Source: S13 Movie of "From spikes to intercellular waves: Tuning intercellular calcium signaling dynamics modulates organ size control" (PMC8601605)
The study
The authors combine a computer model of calcium signalling with live imaging of larval wing discs, the tissue that forms the adult wing. They ask how hormonal stimulation and gap junctions, channels joining neighbouring cells, shape calcium activity.

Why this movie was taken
It is the control for a companion movie in which gap junctions are blocked with carbenoxolone. Here no blocker is added. A dissected third-instar disc is cultured ex vivo in Grace's low-ecdysone medium without fly extract, the usual calcium stimulus. nub-Gal4 drives the calcium sensor GCaMP6f in the wing disc pouch (grey, brighter when calcium rises). The caption lists only the sensor; the matching figure says its control also carried UAS-RyR RNAi. Single panel, spinning-disc confocal, 20x. The text gives one frame every 10 s for 1 h (361 frames); the printed clock reads 00:00 in both the first and last frames, so it should not be relied on. Scale bar 100 µm.

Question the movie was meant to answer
What does calcium do in the pouch cells of an unstimulated disc with unblocked gap junctions, and does it change over time or between places?

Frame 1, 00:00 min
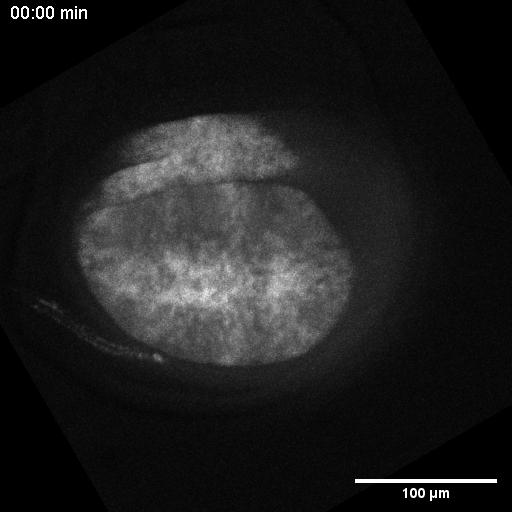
The wing pouch is an epithelial sheet of tightly packed columnar cells that will form the adult wing blade, and here its cells report their cytosolic calcium through GCaMP6f. In these cells, as known from other work, Gq-coupled receptors activate phospholipase C, which makes IP3. IP3 opens receptors on the endoplasmic reticulum to release calcium, and SERCA pumps then take it back up. Gap junctions let IP3 and calcium pass to neighbours, so one cell's release can stay local, spread briefly or become a tissue-wide wave, depending on how strongly the cells are stimulated. Without fly extract, and with the junctions open, this disc shows how the coupled tissue behaves when little drives it.

The pouch appears to be near rest: no cell or cluster flashes sharply above its neighbours, and no wavefront crosses the oval. The sensor is instead graded and mottled, strongest in a broad band across the middle, probably near the dorsal-ventral boundary. A second nub-positive territory lies beyond a dark fold, probably toward the hinge. The band could mean higher resting calcium, but stronger nub-Gal4 expression or tissue curvature through the optical section would look the same. Only changes over time can separate calcium activity from this fixed pattern.

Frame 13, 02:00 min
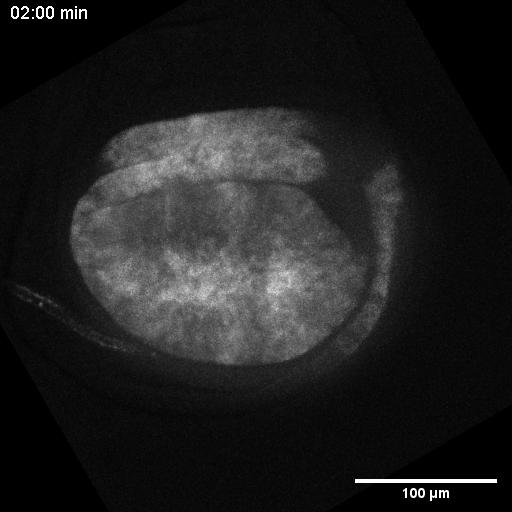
The pouch cells stay near rest. No flash, spreading cluster or travelling front appears over these two minutes, and the mottled GCaMP6f pattern largely holds its place. Coupled cells with little receptor drive probably make too little IP3 for release to spread, although open gap junctions could also dilute small local rises.

The largest change is a crescent of nub-positive tissue beside the pouch, which emerges from blur around one minute and then sharpens. It is unlikely to be a calcium wave: the pouch outline widens and the territory beyond the fold lengthens at the same time, so the disc is probably settling through the focal plane. The crescent is probably another part of the folded epithelium toward the hinge, fitting the earlier reading of that territory.

One patch of the central band stands out slightly more by the end. A slow, local calcium rise is possible, but the same shift in optical section could explain it. The band's persistence favours stable differences between cells, in expression or in resting calcium.

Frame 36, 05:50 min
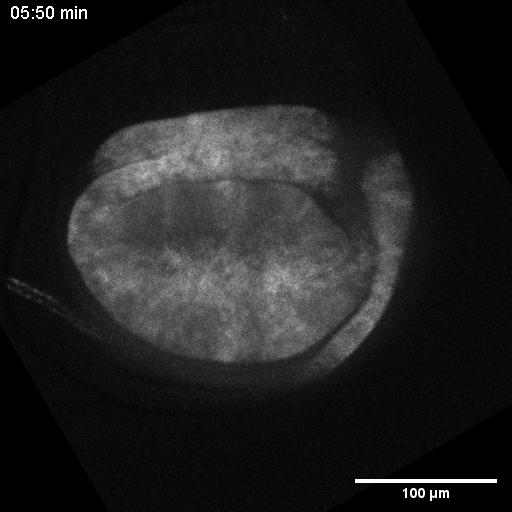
The pouch cells remain near rest: over almost four more minutes, at one frame every 10 s, no cell or cluster flares and recovers, and no front passes between neighbours. Release lasting a few tens of seconds would span several frames, so neither a sustained tissue-wide response nor such single-cell spikes are hidden here. Only rises that are very weak or shorter than the frame interval could escape.

The central band does fade gradually, by roughly 15-20%, including the patch that stood out earlier, and its contrast with the rest of the pouch shrinks. A slow fall in resting calcium as SERCA clears the cytosol is possible. However, the crescent brightens by about a fifth and broadens over the same minutes and the folded territory lengthens, so continued settling through the focal plane is the simpler explanation. Bleaching may add to the fading, but cannot explain the crescent's gain. The fading therefore weakens the earlier suggestion of a local calcium rise in that patch, while the band's persistent position still fits stable expression or tissue-depth differences.

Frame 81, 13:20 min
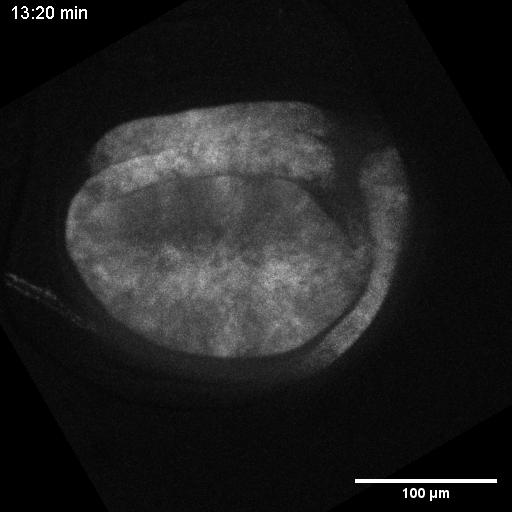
The pouch cells stay near rest for another seven and a half minutes: in frames every 10 s no cell or cluster flares and recovers, and no front crosses the sheet or the folded nub-positive territories. The disc drifts slightly as a whole, while its outline and folds keep nearly the same shape.

The earlier fading has stopped. The central band, its strongest patch, the dimmer tissue around it and the crescent now hold within about 2%. Because the fading ended as the crescent and folds stopped changing, settling through focus remains its simplest cause. Bleaching or a continuing fall in resting calcium should have carried on under the same illumination, and neither is seen.

A steady baseline fits weak IP3 production, with release from the endoplasmic reticulum balanced by SERCA uptake. Open gap junctions alone evidently do not set off waves here. The band's durability again favours fixed expression or depth differences, though stable resting calcium differences remain possible.

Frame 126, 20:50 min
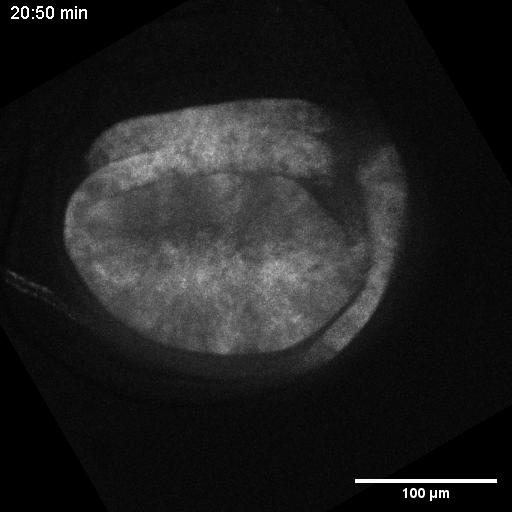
The pouch cells stay at rest for another seven and a half minutes, with no cell or cluster flaring and recovering and no front crossing the pouch or the folded nub-positive territories. The disc only drifts slightly, and the central band, its strongest patch and the crescent keep their relative strengths.

This persistence bears on what the band is. IP3 and calcium can pass through open gap junctions, which should tend to even out calcium differences between neighbours unless each cell's own pumps and leaks maintain them. GCaMP6f is too large to pass, so differences in its expression would remain. A pattern lasting about 20 minutes therefore leans further toward expression or tissue depth.

The quiet still fits too little IP3 to trigger spreading release. If this disc also carries RyR RNAi, as the matching figure says, that is unlikely to be the main cause: earlier work summarised in a wing-disc study found the ryanodine receptor important only in muscle in Drosophila, and wing-disc waves there depended on the IP3 receptor and SERCA [PMC4980486].

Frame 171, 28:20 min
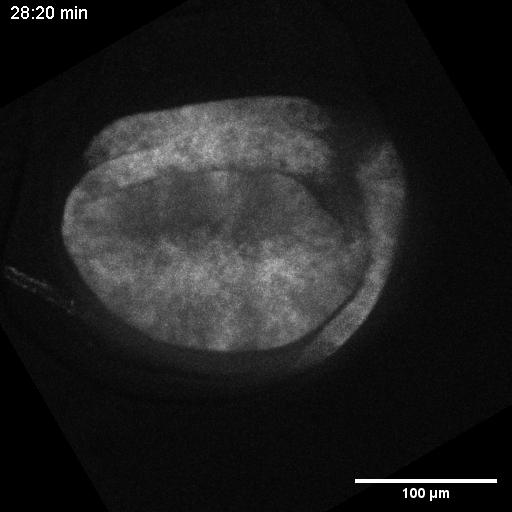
The pouch cells remain near rest through another seven and a half minutes. None flares and recovers, and no front crosses the pouch or the folded nub-positive territories, so the coupled tissue still shows no build-up toward spreading release.

The dimmer half of the pouch, between the central band and the fold, keeps its level, and a lighter streak runs through it. The streak is not new: it has been there since the first frame and stays about a quarter brighter than the tissue beside it. It neither advances from cell to cell nor changes strength, which calcium moving through gap junctions would be expected to do. Like the band, it is therefore better read as a fixed difference in sensor expression, tissue depth or resting calcium.

In other work, blunt mechanical stress to a wing disc sets off slow calcium waves [PMC4980486]. The absence of one here suggests no strong stress at this time, and that the cells continue to hold a low cytosolic calcium level.

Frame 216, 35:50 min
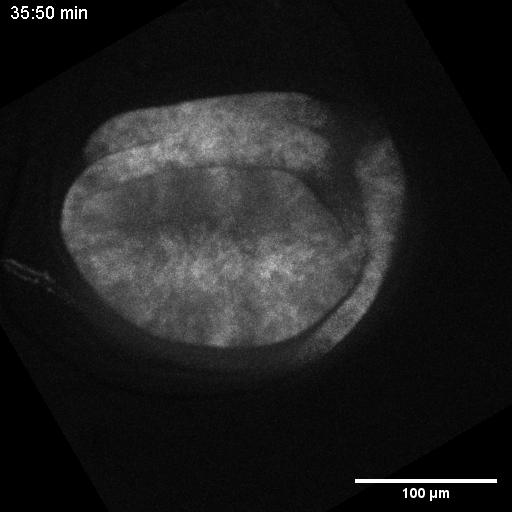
The pouch cells remain near rest through another seven and a half minutes: no cell or cluster flares and recovers, and no front crosses the pouch or the folded nub-positive territories. The central band keeps the same strength and the same fine mottling, and its strongest patches stay in place and do not recruit their neighbours, while the whole disc drifts slowly.

The dimmer half of the pouch and its lighter streak also persist. This makes a passing dip in calcium unlikely there and favours a stable regional difference. The streak runs across the band's axis and roughly lines up with a brighter patch at the opposite pouch margin, so it may follow the anterior-posterior boundary, though no compartment marker confirms that. Expression, tissue depth or steady resting calcium could each produce such a pattern.

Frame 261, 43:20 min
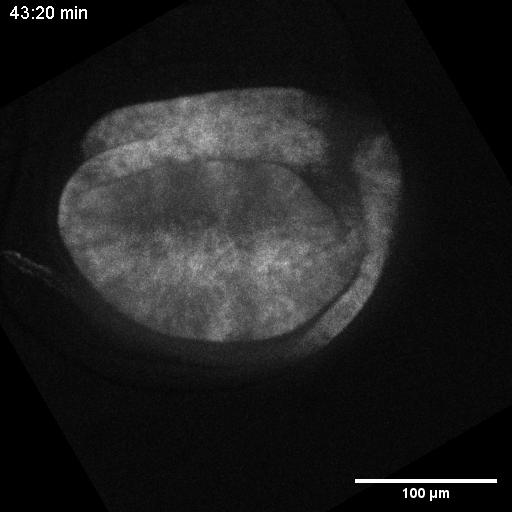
The pouch cells stay near rest for another seven and a half minutes: no cell or cluster flares and recovers, and no front crosses the pouch or the folded nub-positive territories. The central band and its strongest patches hold the same level as the disc drifts, so neither bleaching nor a fall in resting calcium is visible.

The lighter streak persists and still lines up with the brighter patch at the opposite margin. This supports a stable regional difference, possibly along the anterior-posterior boundary, but cannot tell expression from resting calcium.

Long quiet could also mean that cultured cells have lost the ability to respond, and without a stimulus this movie cannot test that. However, dying cells usually lose control of calcium, and the steady signal and intact pouch outline show no sign of widespread failure. In a companion movie in the same low-ecdysone medium, a disc overexpressing Gq alpha keeps lighting up large groups of pouch cells for the whole hour, so this culture does not itself prevent release. Weak IP3 production in living, coupled cells remains the simpler reading.

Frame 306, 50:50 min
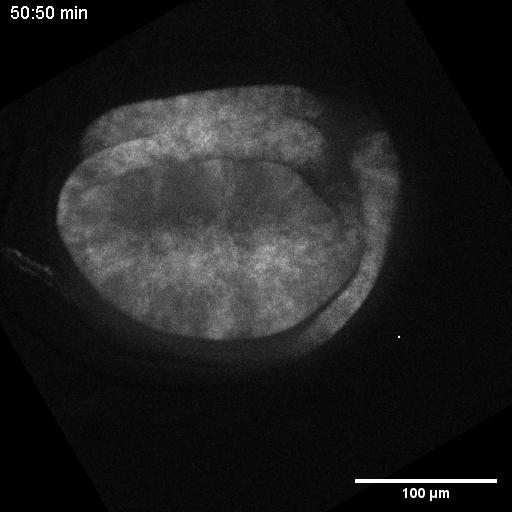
One cell at the pouch margin probably fires a brief calcium spike, the clearest candidate so far. At 49:10 a spot about 3 by 5 µm, on the side toward the thin strand outside the disc, rises nearly half above its surroundings; at 49:20 it is weaker, and by 49:30 it is gone. Its neighbours do not follow. Its cell-like size and fading over two frames suit a spike, although a small particle passing the edge cannot be fully excluded. With junctions open, IP3 or calcium from one cell probably spreads too thinly to start release next door.

The rest of the pouch stays near rest, with no front crossing it or the folded nub-positive territories. The central band, its strongest patch and the streak are unchanged.

The gap-junction-block movie gives this isolated flash its meaning. There, scattered cells flash repeatedly, some for a minute or more, and wing discs depleted of the junction protein Inx2 also sparkle in single cells and small groups [PMC4980486]. Both fit open junctions helping to keep cells quiet by sharing and diluting small rises. One disc of each kind cannot establish that, and weak IP3 production could still account for the quiet here.

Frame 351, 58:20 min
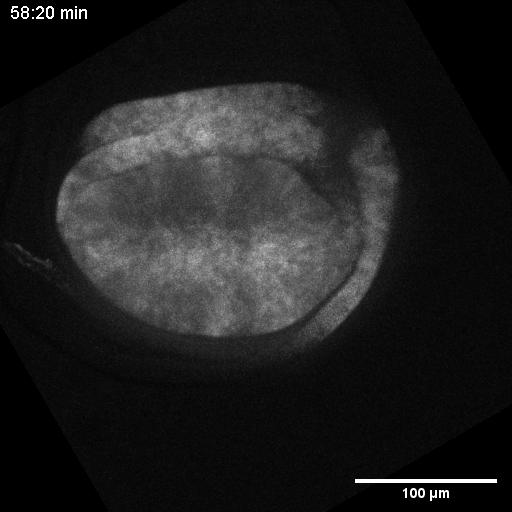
The pouch cells are near rest again: after the brief flash at the margin none flares and recovers, and no front crosses the pouch or the folded nub-positive territories. The cell that flashed does not fire again, so the event started no oscillation. One small patch beyond the fold stands out a little more from its surroundings, but it was already bright, its gain is only a few percent over many minutes, and it does not recruit its neighbours. That is far slower than a spike. The cleft between the two lobes there keeps about the same contrast.

Calcium reporting therefore differs between places but hardly over time. The central band and the lighter streak persist, probably through sensor expression or tissue depth, though stable resting calcium differences are not excluded. Low IP3 production balanced by SERCA uptake best fits this quiet. Without a later stimulus, these cells' ability to respond remains untested.

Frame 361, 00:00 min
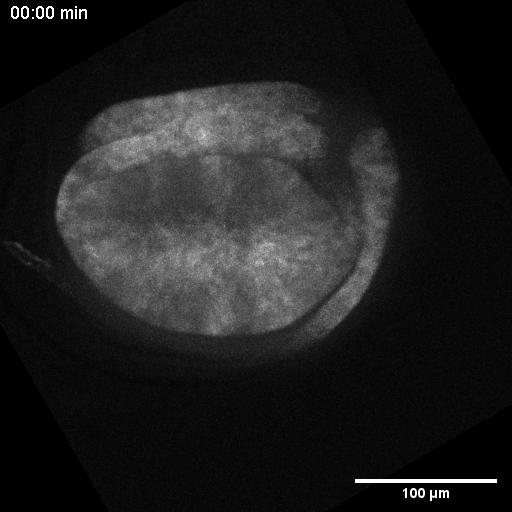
The pouch cells finish the hour still near rest. Over these last 100 seconds, no cell or cluster flares and recovers, and no front crosses the pouch or the folded nub-positive territories. The clock has simply rolled over at 60 minutes.

The central band's strongest patch and the streak vary slightly from frame to frame, without a lasting rise or any recruitment of neighbours, so this is flicker rather than calcium release. A rise of less than about a tenth in a single cell could still hide in the mottling. The margin cell that flashed briefly about ten minutes earlier stays quiet.

The compact patch beyond the fold also holds its place, which fits stable sensor expression, tissue depth or resting calcium better than a transient. Probably, IP3 production remains too low to start spreading release, even with gap junctions open.

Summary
Pouch cells share IP3 and calcium through gap junctions, but a wave needs enough IP3 to open endoplasmic reticulum calcium channels in cell after cell. Here GCaMP6f shows no spreading release from the start to the last frame at about 60 min, whose clock has rolled over to 00:00. The one clear candidate event is a single cell-sized spot at the pouch margin, which brightened at 49:10, weakened at 49:20 and vanished without recruiting neighbours. Weak receptor drive, with SERCA keeping cytosolic calcium low, best fits this quiet, but none of those steps was measured.

In the first minutes the central band faded while a nub-positive crescent came into view beside the pouch. This was probably the disc settling through focus, because the fading stopped by 05:50 and bleaching should have continued. From then on the main pattern held: a brighter central band, a dimmer half next to the fold, and a streak across that half that was present from the first frame. The pouch's mean signal stayed within about 2%. The disc drifted, but the pouch kept nearly the same size.

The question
The movie largely answers it for this disc. Unstimulated pouch cells with unblocked gap junctions stayed near rest through all the 10 s frames, with no wave, no regional response and at most one brief single-cell spike. Rises below about a tenth, or shorter than the frame interval, could still be missed. Sensor signal differed between places, and that pattern changed little after the early fading; one sensor cannot separate resting calcium from expression or depth. In the companion disc with carbenoxolone, scattered cells flashed repeatedly, some for a minute or more. Open junctions may therefore damp local release, but that rests on one disc of each kind, and the blocker may act elsewhere. In the same medium a disc overexpressing Gq alpha lit up large groups of cells, which supports weak upstream drive as a reason for the quiet.

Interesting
1. The central band and the streak crossing the dimmer half seem to follow the dorsal-ventral and perhaps anterior-posterior axes. Cells there could hold different resting calcium, perhaps under patterning signals, but expression or depth is at least as likely (low confidence). Co-expressing a calcium-insensitive red protein with nub-Gal4, taking z-stacks and staining compartment markers would test this.

2. Only one probable spike appeared in an hour, although local spikes are reported in discs cultured without fly extract in Schneider's medium [PMC5317010]. RyR RNAi is an unlikely sole cause: the paper's other RyR RNAi disc in this medium still shows a few brief single-cell flashes, and RyR is thought to matter mainly in muscle [PMC4980486]. The medium or disc-to-disc differences may explain it (high confidence in the quiet, low in its cause). Several matched discs with and without the RNAi, imaged every second or two and given fly extract at the end, would test this.

3. A thin, double-edged strand lies outside the pouch at 00:00, and less of it is visible later as the disc drifts. It may be an autofluorescent tracheal branch (low to moderate confidence). A disc lacking GCaMP6f and a chitin stain would check this.

